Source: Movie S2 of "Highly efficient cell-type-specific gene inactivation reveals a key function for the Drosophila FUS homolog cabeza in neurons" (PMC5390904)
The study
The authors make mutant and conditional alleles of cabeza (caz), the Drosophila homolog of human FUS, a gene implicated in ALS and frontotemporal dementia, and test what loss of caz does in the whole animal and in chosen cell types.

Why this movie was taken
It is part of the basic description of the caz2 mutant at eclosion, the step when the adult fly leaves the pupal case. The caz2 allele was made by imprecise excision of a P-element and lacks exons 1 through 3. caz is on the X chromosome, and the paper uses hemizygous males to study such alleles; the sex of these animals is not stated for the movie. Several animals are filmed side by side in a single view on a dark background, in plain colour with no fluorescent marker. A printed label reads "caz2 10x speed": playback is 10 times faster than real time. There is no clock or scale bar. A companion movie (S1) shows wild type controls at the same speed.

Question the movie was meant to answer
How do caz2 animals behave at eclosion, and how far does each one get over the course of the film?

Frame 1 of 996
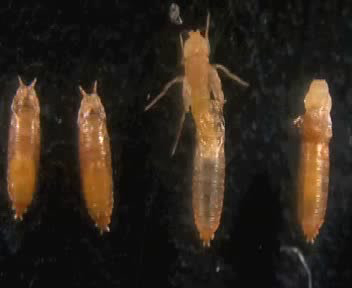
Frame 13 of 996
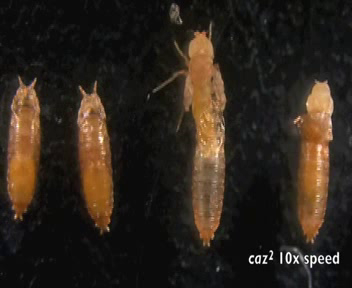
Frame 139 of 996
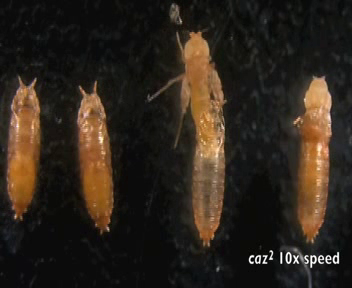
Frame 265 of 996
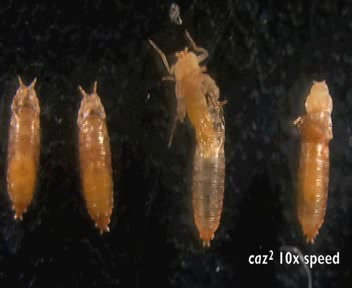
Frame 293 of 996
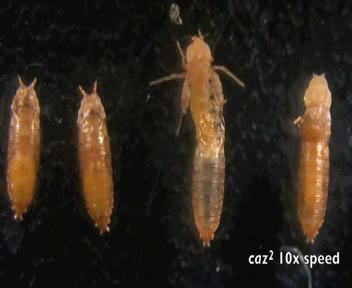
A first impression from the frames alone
A steady eclosion-like thrust rhythm lasts more than half an hour with no forward ratchet. Seen: the animal pushes out and slips back about once every eight film frames in every segment, with its hind abdomen shifting in the same rhythm, and it is no further out at frame 995 than at frame 1. Known: normal eclosion is a timed motor programme whose abdominal waves add up to exit. Inference: the rhythm generator and enough muscle for a near-constant stroke are preserved. What may be missing is whatever holds each gain, such as anchoring of abdominal segments against the case, wave direction or force. Little fatigue of this rhythm is apparent, which argues against a simple run-down of motor output.

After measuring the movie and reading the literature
Stuck fly keeps thrusting but gains nothing
One fruit fly lacking the FUS-like gene cabeza, stuck with its head outside the pupal case, thrust 108 times in three filmed stretches with strokes about as long as those of one normal fly at the same stage, but gained no ground, whereas the normal fly gained ground and got out.

A fly leaves its case by telescoping its front end outward while the abdomen works behind it; many small strokes add up to exit. One caz2 animal of the four filmed makes these strokes and goes nowhere. What holds it back is untested: force, anchoring and wave direction were not measured.

The observation holds for that animal. Tracking its head tip gave 108 cycles in three windows, period 7.4-7.8 frames, about 5 px out and 5 px back, against 0.1 px for a stationary case. Stroke and tempo did not run down, though the forward limit fell back about 1 px. Shading of the hind abdomen cycles in step. Only about 5.6 minutes were filmed (25 fps assumed); an unbroken half-hour is inferred. The other half-out mutant does not show this rhythm.

Wild-type animal 2 at the same stage is the control. Over 10 cycles it thrust at a similar tempo (6.97 frames) and stroke (5.3 px), with the same fading of motion toward the case mouth. It gained 16 px per 100 frames; none of 107 mutant windows gained more than 1.9. Yet it slipped back too: its slip fraction, 0.77-0.86 depending on a one-frame window shift, touches the mutant range of 0.86-1.15. So slipping is normal, and the data do not show a lost ratchet; in any animal that stays put, advance and slip must cancel.

The first reader's inference is therefore partly supported: rhythm and stroke are preserved during filming, but the missing hold is unproven. Weak or poorly coordinated abdominal drive is favoured at about even odds, because caz2 pharate adults have fewer and misoriented dorsal abdominal muscles (PMC7190187) and neuronal Caz rescues eclosion. Normal stroke size counts somewhat against weakness, and a jam at the case mouth remains a real rival.

A lead is tempo. Both emerging wild-type animals quicken, to about 4.2 and 5.4 frames per cycle, while no mutant window falls below 6.4. Two of seven bands in one wild-type animal disagree, the fastest value sits at the sampling limit, and failure to quicken may simply follow from being stuck.

The source paper already reports that these animals try to eclose and fail from motor incapability; the text passages, Figures 2, 3 and 5 and supplement read give no rhythm. The nearest stuck-fly case, a partly rescued Eh null, has sporadic contractions (PMC7225733). A regular rhythm here suggests, by inference, a fault after the programme is started. More caz2 animals, full frame rate and wild-type flies held in the case would settle it.

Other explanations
1. Mechanical block at the case mouth (wing, leg, torn case, dried fluid) with normal motor output: about 0.25. For: mouth level moves under 0.75 px, thorax about 1.5 px; stroke and tempo are normal for the stage. Against: wild type has the same gradient at this stage and passes; animal 3 is also stuck, further out; only a few per cent of caz2 animals eclose (Figure 2c, a check, read from the plot), although that could include repeated jams.
2. Selective loss of anchoring or wrong wave direction (the first reader's version): about 0.15. For: head and hind-abdomen shading oscillate in place in fixed phase. Against: stage-matched slip fraction overlaps wild type; no usable wild-type phase.
3. The animal is held in an early phase of the motor programme, not shifting to the faster late phase: about 0.08 as primary cause; see the novel case.
4. Fatigue during filming: under 0.05, amplitude and period unchanged. Fatigue before filming cannot be excluded.
5. Drift, repeats or codec artefact: under 0.01.

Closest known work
Nearest for the phenotype: PMC7225733 (opened, passages). Eh-null flies with EH restored in Inka cells open the operculum, inflate the ptilinum repeatedly and may partly emerge. Same: repeated attempts, stuck part-way. Differs: abdominal contractions there are sporadic and lack the rhythmic peristalses of wild type; here the rhythm is regular.
Nearest for the mutant: PMC7190187 (opened, passages). caz2 and cazKO have fewer, misoriented dorsal abdominal muscles; abdominal muscle is linked to eclosion. No eclosion kinematics in the passages read.
PMC6219715 (opened, passages): same caz eclosion failure, rescued by Xrp1 heterozygosity.
PMC12393706 (opened, passages): EH-receptor ecdysis failure; no matching kinematics seen.
PMC8331185 (listing only): pupal muscle activity, different stage.
Left as new: a regular early-stage rhythm of normal stroke with zero gain in one caz2 animal. Searches 17-19, 26, 27, 32 found no caz/FUS eclosion kinematics; older work may lie outside this collection.

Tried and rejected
Camera drift and splices. Fatigue. Slip fraction as the genotype difference: rejected on stage-matched windows, as ranges touch and the wild-type figure moves from 0.77 to 0.86 with a one-kept-frame shift. The pooled wild-type 0.63 mixes in the later fast phase and is not used. Abdominal wave phase: caz2 locked, wild type unresolved, so no difference claimed. Late wild-type stroke lengths under-sampled. The 'case length' printed in a check included title text and was discarded. S5 rhythm not measured. Animal 3 does not repeat the rhythm.

